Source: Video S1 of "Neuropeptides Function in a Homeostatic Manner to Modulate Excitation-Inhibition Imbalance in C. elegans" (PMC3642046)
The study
The authors work with C. elegans carrying acr-2(gf), the n2420 gain-of-function mutation (Val309Met) in a subunit of a nicotinic acetylcholine receptor found in the cholinergic motor neurons of the ventral cord. They combine it with mutations in genes for neuropeptide processing, release and reception, and test what these do to movement and to neuromuscular transmission.

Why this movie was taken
It shows the acr-2(gf) single mutant, the reference strain against which the double and triple mutants in the other videos are compared. An adult moves freely on a freshly seeded NGM agar plate, with no drug mentioned. It is a single-panel view without fluorescent markers or labels. The methods describe 90 s recordings of young adults at five frames per second, which fits the roughly 450 distinct frames here (most frames seem to be stored twice). No scale or clock is given.

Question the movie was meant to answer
How does an adult acr-2(gf) worm move, and do its body posture and body length change over time?

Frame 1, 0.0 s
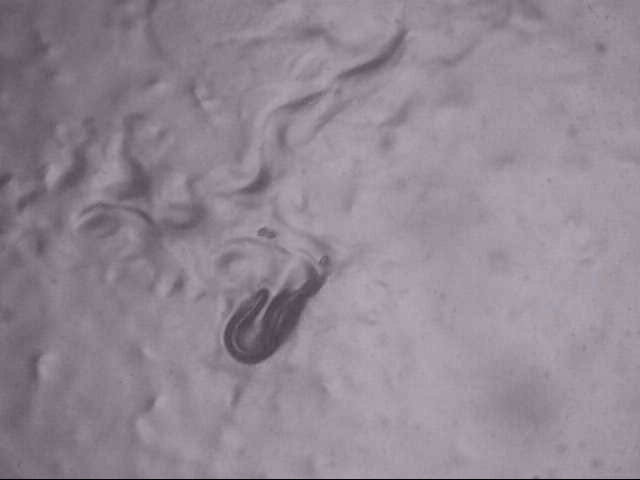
The worm's locomotor circuit normally bends the body by contracting muscle on one side while relaxing the other. Cholinergic motor neurons in the ventral cord excite body-wall muscle and also drive GABA neurons, which inhibit the opposite muscle; alternating this pattern along the body produces the crawling wave. The ACR-2 receptor sits on the cholinergic neurons themselves and sets their excitability. The n2420 change, Val309Met, lies in the pore-lining region and makes the channel overactive. Other work links it to excess cholinergic drive, reduced GABA output and spontaneous convulsions, in which muscles on both sides contract together and the body briefly shortens. Neuropeptides could adjust this balance, so the single mutant supplies the baseline for the study.

At this moment the adult is folded into a hairpin, with its two limbs lying nearly parallel, so muscle on the inner side of the bend is probably much shorter than on the outer side. That asymmetry suggests a deep turn or coil rather than a symmetrical whole-body contraction, but one frame cannot tell whether the posture is brief or held. Head and tail are not yet distinguishable. Curving tracks in the lawn indicate earlier crawling by this or other worms, and small oval bodies nearby are probably laid eggs.

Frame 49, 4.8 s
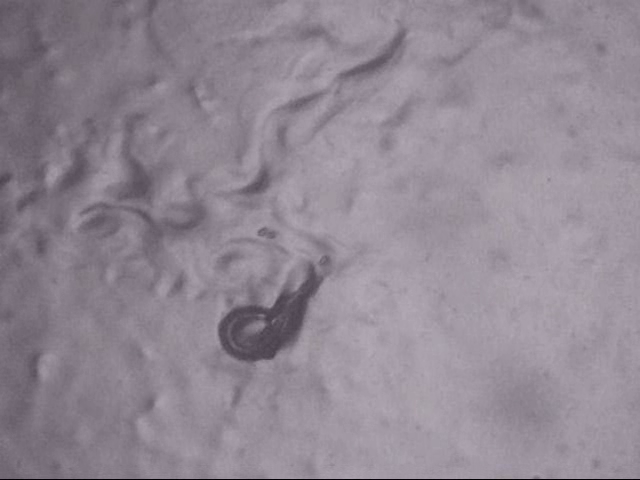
The worm tightens its one-sided bend into a closed coil and, at about 4.6 s, probably lays an egg. Within the first 0.8 s the free, shorter limb curls inward and meets the other limb, and the loop then stays closed. Between 4.4 and 4.8 s a small bulge springs out on the outer edge where the bend meets the straight limb, and it then stays. So sudden a change, and about the size of the eggs lying nearby, fits expulsion through the vulva better than slow reshaping of the body, although no separate egg outline can be seen.

The bend is therefore held for seconds while the vulval muscles act. Muscle on the inner side probably stays contracted, through sustained cholinergic drive. If the bulge is an egg, the stretched outer side is ventral and the coil is dorsal, which argues against an omega turn, normally a tight ventral bend (PMC3614513). The curled end is probably the head and the tapered end the tail. No abrupt symmetrical shortening is evident, but the overlap hides true body length, so a mild convulsion cannot be excluded.

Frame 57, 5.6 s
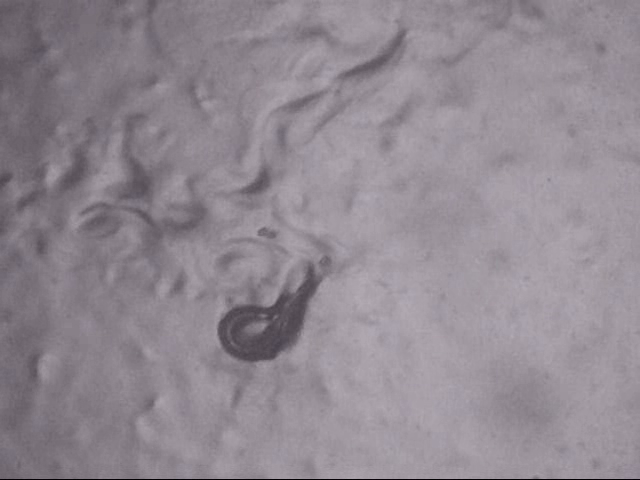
The worm keeps its body coiled, with only a slight easing of the loop. The gap inside changes from a cramped oval toward a longer teardrop, and the overlap with the straight limb looks smoother, as if the presumed head had pushed a little along the body. Most of this appears in the second half of the interval, when the compressed image also refreshes, but the front limb also thickens slightly, so some real movement is likely.

The easing probably reflects a small drop in contraction on the inner side, or a slow forward push of the head along the body that brings a thicker part of the body into the front limb. It is not a switch of activity to the opposite muscles, because the bend keeps its direction and place. The bulge at the outer edge, probably the egg just laid, stays where it appeared. The persistence of the coil fits sustained muscle drive. No abrupt whole-body shortening is visible, though overlap still prevents a reliable length estimate.

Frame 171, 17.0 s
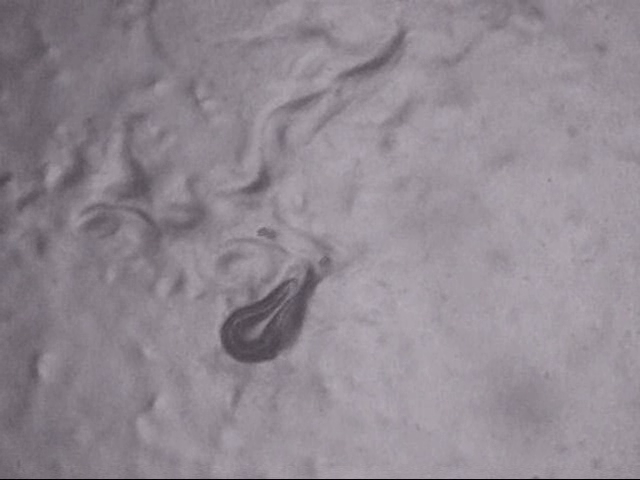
The worm uncoils its presumed head end and slides slowly forward through the deep bend, which stays fixed on the agar. The free limb separates from the straight limb by 7.5 s and extends beside it, mostly by about 12–13 s, then nearly stalls with a narrow gap at 17.0 s. From the bend to the head tip it is now clearly longer than at the start, by roughly a seventh of the body length, and thicker at the same place on the agar. A thicker part of the body has therefore probably moved into it, so the reach is not just uncurling.

If so, the bend travels backward along the body even though its place does not change, which is very slow forward crawling in its own groove. Contraction on the inner side has probably fallen near the head while the deep bend is renewed farther back. The dark wedge beside the presumed egg remains, but it could be partly an emptying groove, so it does not prove an anchored tail. The bulge at the outer edge stays where it appeared, as a laid egg would. Recovery from a mild contraction could add to the reach, and no abrupt symmetrical shortening is visible.

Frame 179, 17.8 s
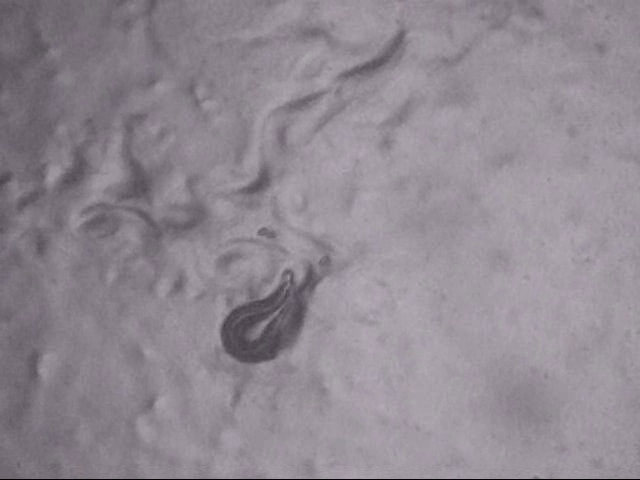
The worm bends its presumed head outward as its rear end probably begins to leave the far end of its groove. Between about 17.1 and 17.5 s a blunt, rounded tip becomes distinct, and by 17.8 s the free limb has a slight S-shape. Its faint central line, possibly the lumen of the mouth and pharynx, strengthens the head assignment. Over the same time a pale gap opens between the straight limb and the dark wedge beside the presumed egg, and the front limb thickens slightly behind the neck.

The reversed curvature suggests that muscle on the former outer side now pulls at the head, beyond the relaxation seen earlier. In C. elegans, head muscles are driven largely by nerve-ring motor neurons, whereas ACR-2 acts mainly in ventral-cord neurons (PMC2787625), so the head can probe while the deep bend persists.

The pale gap suggests that the tail has slid or been drawn forward and that the wedge is an empty groove, although a change in the liquid film around the worm could look similar. A mild shortening with thickening would also fit, but both ends do not clearly draw in.

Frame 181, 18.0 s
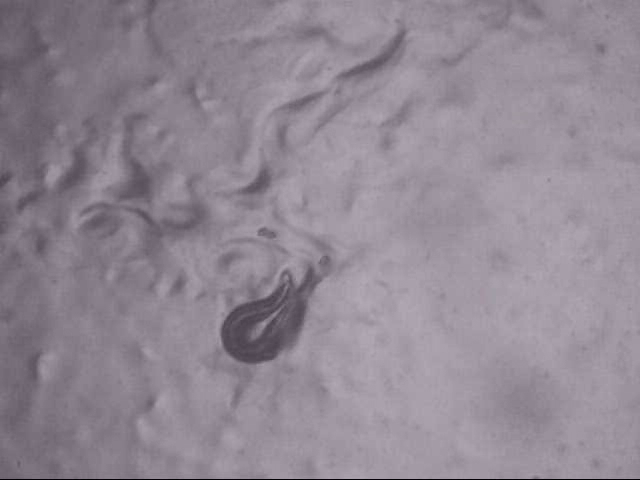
The worm holds its posture over these 0.2 s: the deep bend and the outward curve of the presumed head both persist. The head tip may sit very slightly farther from the straight limb, but the image refreshes at the same moment, so this cannot be counted as a new movement. The blunt tip and S-shaped free limb survive that refresh, as does the pale gap between the straight limb and the wedge beside the presumed egg. The head bend is therefore a real posture, and the wedge looks more like a vacated groove than a tail.

Muscle on the inner side of the main bend has probably not relaxed. The interval is only a small part of a normal crawling cycle on agar, so the stillness adds little evidence for sustained drive. The outline shows no abrupt shortening.

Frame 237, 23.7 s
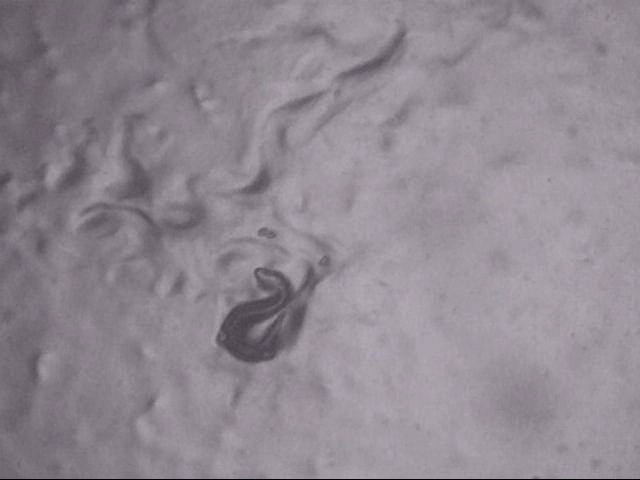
The worm lays an egg at about 22 s, while its deep bend stays in place. Within 0.4 s, from 21.6 to 22.0 s, a small oval pops out at the outer edge of the bend, pushing the contour into a corner; by 23.7 s the body presses against it and its bright centre is clear. Its size matches the eggs on the lawn, and the body point it came from lies near the middle of the animal, where the vulva should be. Vulval muscles expel the egg. In other work they act during egg release when the adjacent ventral body-wall muscle is relatively relaxed (PMC5142809), which fits an egg leaving on the stretched outer side.

That side is therefore ventral and the deep bend dorsal, unlike an omega turn. The bulge that appeared by 4.8 s lies about a quarter of a body length back along the same outer edge, at a similar body distance from the head then. It is probably an earlier egg, and the vulva has since slid forward past the bend with the body.

The head swings farther ventrally, extends, then hooks sharply by 22.8 s. The groove behind the tail keeps emptying, so the worm crawls forward slowly.

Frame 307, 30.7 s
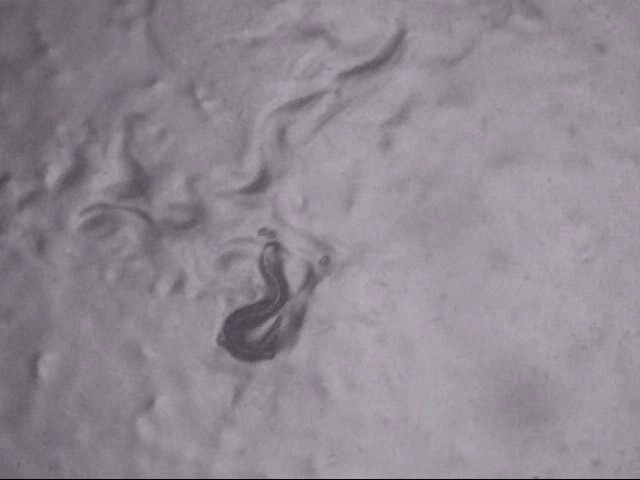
The worm straightens its hooked head while the deep bend stays in place. The hook opens mostly by 24.9 s. The head then extends more slowly until its tip nearly reaches the pair of presumed eggs ahead, and by 30.7 s the blunt tip may tilt slightly toward the opposite side. Muscle on the ventral side of the head has probably relaxed, perhaps with some contraction on the dorsal side, so head muscles can still alternate.

Measured along the body, the head is about as far from the new egg as before, so unhooking explains nearly all of the added reach and the body advances little. The groove behind the tail pales further, which may be a small forward slide or the liquid film draining. Head movement thus runs well ahead of progress, although this does not show that ACR-2 activity causes it. No abrupt shortening appears.

The egg laid at about 22 s stays beside the outer bend and becomes less distinct as the body presses against it.

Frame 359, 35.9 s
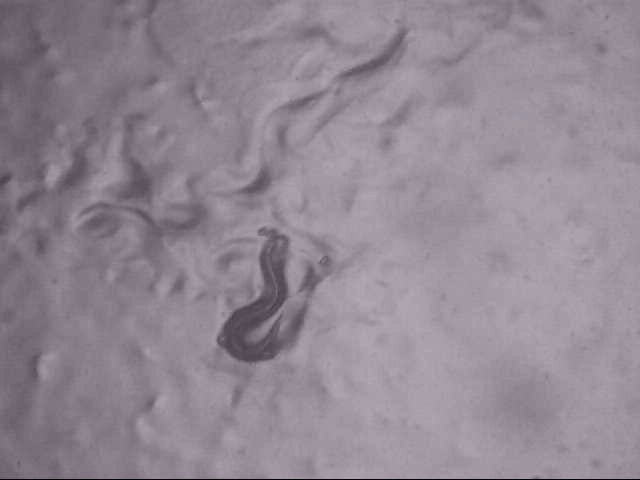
The worm slowly pushes its head forward and tilts the tip toward the dorsal side, until the mouth end lies against the pair of presumed eggs it had almost reached. Most of the tilt comes by about 33 s and the reach is gradual, so this is a slow creep rather than a probing swing. The head was already unhooked, and the neck bend opens only slightly, so straightening may not explain all of the added reach.

The rear part of the bend narrows over the same seconds, as it would if the tapering tail were being drawn into it. The body is therefore probably sliding forward through a bend that keeps its place on the agar, by only a few percent of its length. Relaxation on both sides, perhaps recovery from a mild shortening, could contribute. No abrupt shortening appears.

The bright-centred oval at the outer bend is distinct again and has not moved, as expected of a laid egg lying against the body.

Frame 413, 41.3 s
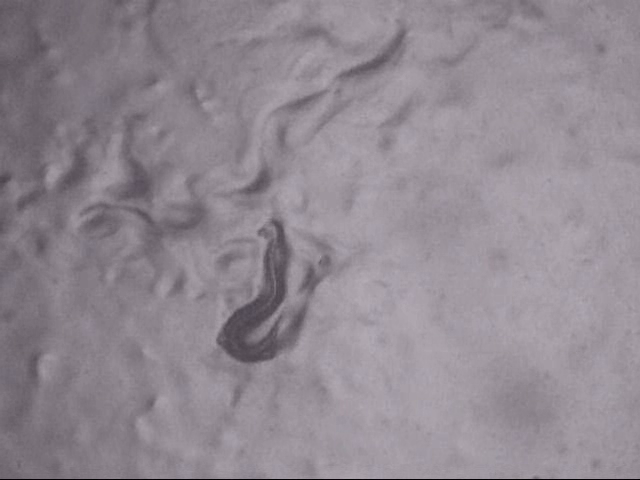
The worm slides its head past the pair of presumed eggs and then curls the tip around them, while the deep bend keeps its place on the agar. The tip slips along their dorsal side and gains most of its reach by about 38.6 s. From about 39.5 s it bends back toward the ventral side, forming a small hook over the eggs by 41.3 s. Head muscles have probably switched from dorsal to ventral contraction, giving the foraging-like head another slow reversal. Contact with the eggs may guide or trigger the hook, but this cannot be tested here.

Measured along the body, the head moves farther from the egg laid at 22 s by something near a tenth of the body length. The neck also straightens, but the tail end hardly follows in these seconds, so part of the advance may be true lengthening as muscles on both sides relax, ahead of the rear. Forward sliding with a poorly visible tail is the alternative. No abrupt shortening appears, and the laid egg stays against the outer bend.

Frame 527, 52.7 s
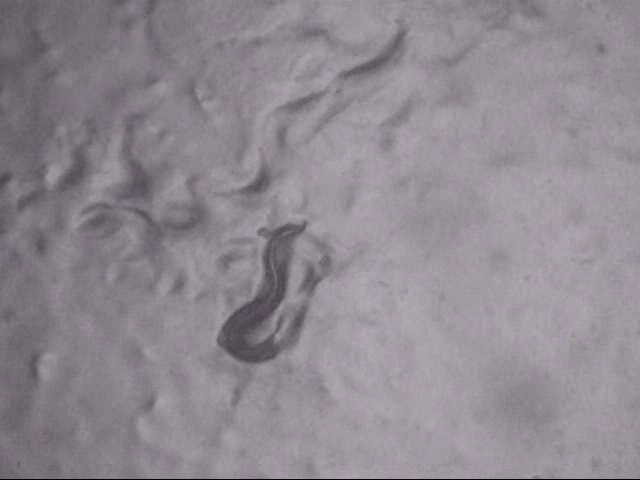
The worm releases its hook around the presumed eggs, throws its head toward the dorsal side, and draws its rear end forward at the same time. The hook opens by 43.2 s, and the tip makes only small movements until about 47 s. Within the next 2 s the head bends sharply toward the emptied groove. By 50.8 s this bend has partly opened into a slanting reach, which is held with slight reshaping of the tip at 52.7 s.

Head muscles have probably switched from ventral to dorsal contraction, then partly relaxed. This fast reversal shows that the head circuit can still alternate strongly, so weakness of the head muscles does not explain the poor progress.

As the head swings, at about 47–49 s, the dark rear end withdraws along the inner side of the bend by a few percent of the body length, leaving a pale gap, and the front limb thickens slightly. The rear has probably been pulled up after the earlier advance of the head. A mild shortening on both sides could contribute, because the head bend hides how much reach was lost. The egg at the outer bend stays where it was laid.

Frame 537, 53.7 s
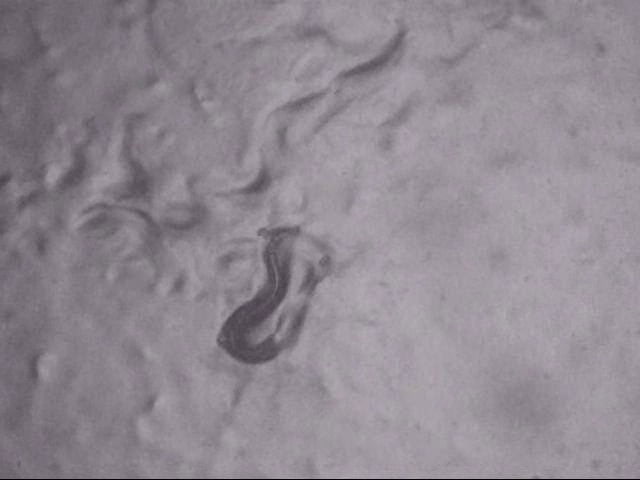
The worm re-bends its head toward the dorsal side, partly reversing the opening seen at 50.8 s, while its mid-body stays almost still. Between 52.7 and 53.2 s the slanting head swings down until it lies nearly crosswise to the neck, and the slight outward flick of its tip disappears. The posture then changes little through 53.7 s. Dorsal head muscle has probably tightened again briefly and then held, a small adjustment within the same bend rather than another full reversal.

The head reaches a little less far, which the sharper angle can explain; slight local retraction is possible. The main bend, neck and rear end barely move, and the nearby presumed eggs stay put, so the head movement recruits no backward wave in this second. No whole-body shortening accompanies it, which argues against a strong convulsion at this moment. The egg laid at about 22 s still lies against the outer bend, unmoved.

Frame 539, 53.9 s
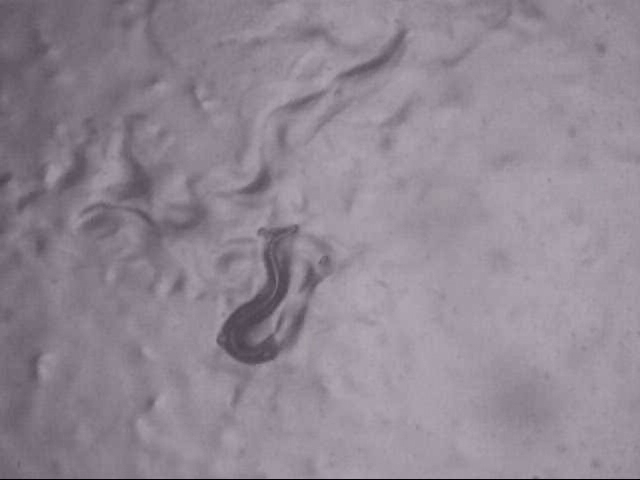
The worm holds its posture over these 0.2 s: the head stays bent nearly crosswise toward the dorsal side, while the deep bend and the rear end inside it keep their places. Dorsal head muscle has probably stayed contracted since the re-bending by 53.2 s, with no return swing and no bend spreading back through the neck.

The head tip looks more distinct and turns very slightly outward, but the whole image refreshes at this moment, so this is not good evidence of a new movement. It also means that the flick reported as lost by 53.2 s may have been partly blurred by compression rather than fully straightened. The crosswise head bend survives the refresh, so it is a real posture.

The laid egg stays against the outer bend and no abrupt shortening appears. So brief a pause adds little evidence about sustained cholinergic drive.

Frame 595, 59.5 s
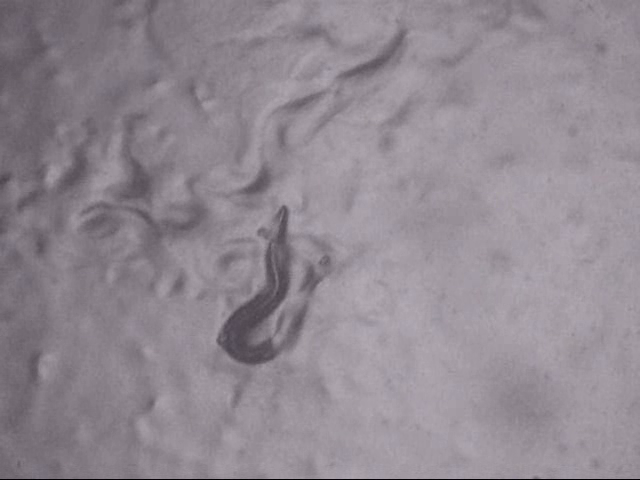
The worm reverses its head bend again, then lets the head straighten and rest while the mid-body hardly moves. By 54.8 s the head has swung out of its crosswise dorsal posture, and its tip already curls toward the ventral side, over the nearby presumed eggs. Dorsal head muscle has therefore probably relaxed as ventral muscle at the tip contracted, rather than the head simply springing straight. The tip uncurls by about 56.7 s, and by 57.6 s it leans slightly dorsally, suggesting that muscle tension has become more even across the head.

The head then changes little through 59.5 s, so its activity comes in bursts separated by pauses. The front of the neck straightens with it, but the reversal does not travel into the main bend; the dark rear end only creeps a little farther forward. The extended head now lies about three quarters of a body length from the egg laid at 22 s, against about half when it was laid. Since the egg has stayed put, the body has slid past it. Unbending explains the reach regained in these seconds, so no recovery from a convulsion need be invoked.

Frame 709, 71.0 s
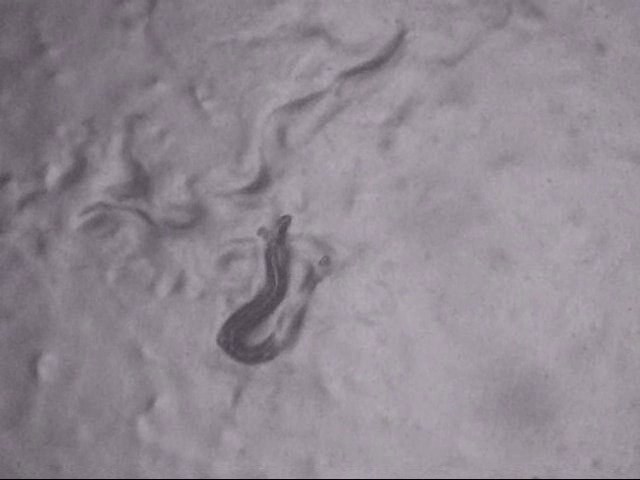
The worm rests its head for nearly 10 s, then pulls it back and tilts the tip toward the dorsal side, while the deep bend keeps its place. Through 69.1 s the head stays extended past the presumed eggs with only slight changes at the tip, so the pause after the last burst of head movement is long. By 71.0 s the tip has drawn back toward the eggs and leans dorsally, and the head behind it looks shorter and broader.

Dorsal head muscle has probably contracted. The tilt may not account for all the lost reach, about a twentieth of the body length, so muscle on both sides of the head may have shortened together. A small backward slide is an alternative, because the dark rear end edges slightly back over these seconds; bending out of the focal plane could also look similar. The front limb does not clearly thicken, so this is at most a local contraction rather than a whole-body convulsion. The egg laid at 22 s remains against the outer bend, only less sharply outlined.

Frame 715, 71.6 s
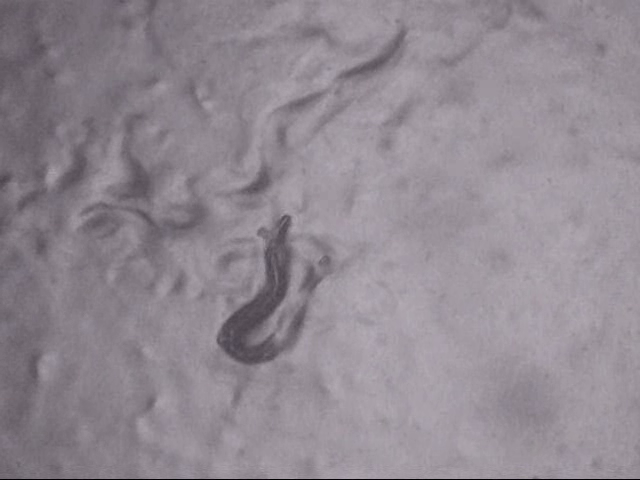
The worm holds its head drawn back and tilted toward the presumed dorsal side, with only a slight straightening of the tip, while the mid-body stays locked. Around 71.3 s the small hook at the tip opens into a straighter slant, and a bright central line, probably the lumen of the mouth and pharynx, becomes clearer. Dorsal muscle at the very tip may have eased a little, but the image also sharpens at this moment, so the change could be partly apparent.

The tip does not regain the reach it lost by 71.0 s, and it stays beside the presumed eggs. The retraction is therefore a posture held for at least 0.6 s, consistent with muscle tension persisting in the head, although its cause remains open. The main bend and tail keep their places, so the contraction neither spreads backward as a wave nor grows into a visible whole-body shortening.

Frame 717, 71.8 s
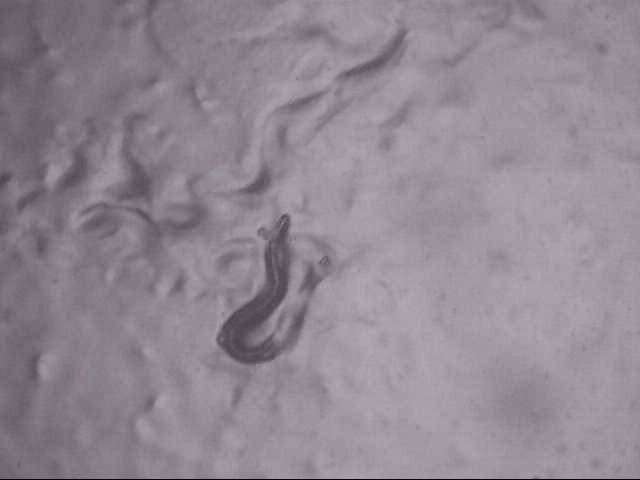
The worm holds its posture over these 0.2 s: the head stays drawn back with its dorsal tilt beside the eggs, while the deep bend and the rear end inside it keep their places. The whole image refreshes at this moment, bringing out finer detail along the neck and main bend, so the sharper internal lines are not evidence of movement. The head's tilt and shortened reach survive that refresh, which makes the retraction reported by 71.0 s more likely to be a real posture, probably held by continuing tension in head muscle.

No bend spreads back from the head and the outline does not shorten further, so neither a crawling wave nor a convulsion begins here. The egg laid at 22 s stays against the outer bend, and no further egg appears. So short a pause says little about whether cholinergic drive is sustained.

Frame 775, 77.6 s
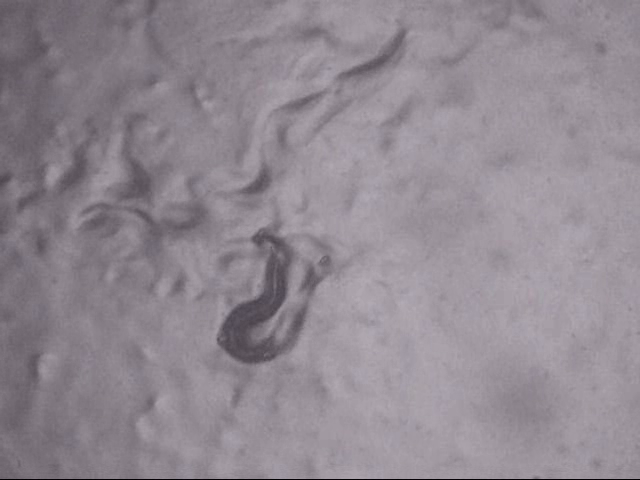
The worm contracts briefly along much of its body, drawing in its head and thickening, then partly relaxes with the head hooked toward the ventral side. From about 73.2 s the tip retreats, and between 74 and 75 s the head swings ventrally over the pair of presumed eggs, deepening into a sharp hook by 76.6 s that is held at 77.6 s. In the same seconds the front limb of the bend thickens by about 6% and the neck broadens. The rear part of the bend thickens by about a quarter, as the rear end is drawn in.

Thickening on both sides of the bend, with the head pulled back, fits muscle on both sides shortening together, a mild convulsion of the kind known in acr-2(gf) animals (PMC7272019). The body is thickest from about 74 to 76 s and is returning toward its earlier width by 77.6 s, while the hook persists. The hook is therefore a separate ventral contraction of head muscle that outlasts the shortening. A backward slide could also pull the head in, but it would bring a thinner part of the body into the front limb. Hooking explains some of the lost reach, so the length change is uncertain. The laid egg stays put.

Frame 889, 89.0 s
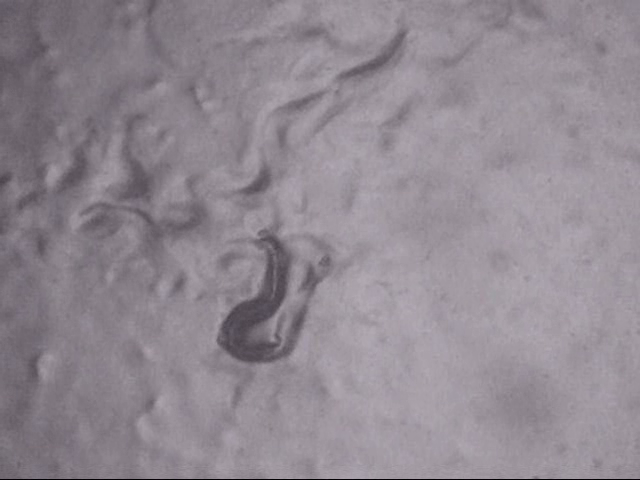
The worm unhooks and extends its head, then contracts abruptly along its length, drawing in both ends and thickening. The hook opens by about 81.4 s, and the head stays extended on a ventral slant until about 86.8 s, so ventral muscle at the tip probably relaxed while the body also returned to its thinner state. From 86.8 to 88.2 s the head withdraws and its tip hooks ventrally again. Over the same time the thin tail tip inside the bend curls into a small dark hook and is pulled in, leaving a dark, pointed end. The rear part of the bend thickens by about a third and the front limb by about 7%.

Shortening at both ends with thickening on both sides of the bend is what joint contraction of dorsal and ventral muscle would produce, so this is probably a convulsion like those known in acr-2(gf) animals (PMC7272019). Measured along the body, length falls by roughly a tenth, although the hook and the faint tail tip make this approximate. The paler limb beyond the tail is a vacated groove, so earlier notes were wrong to place an anchored tail beside the first egg. The egg laid at 22 s stays put, and no crawling wave follows.

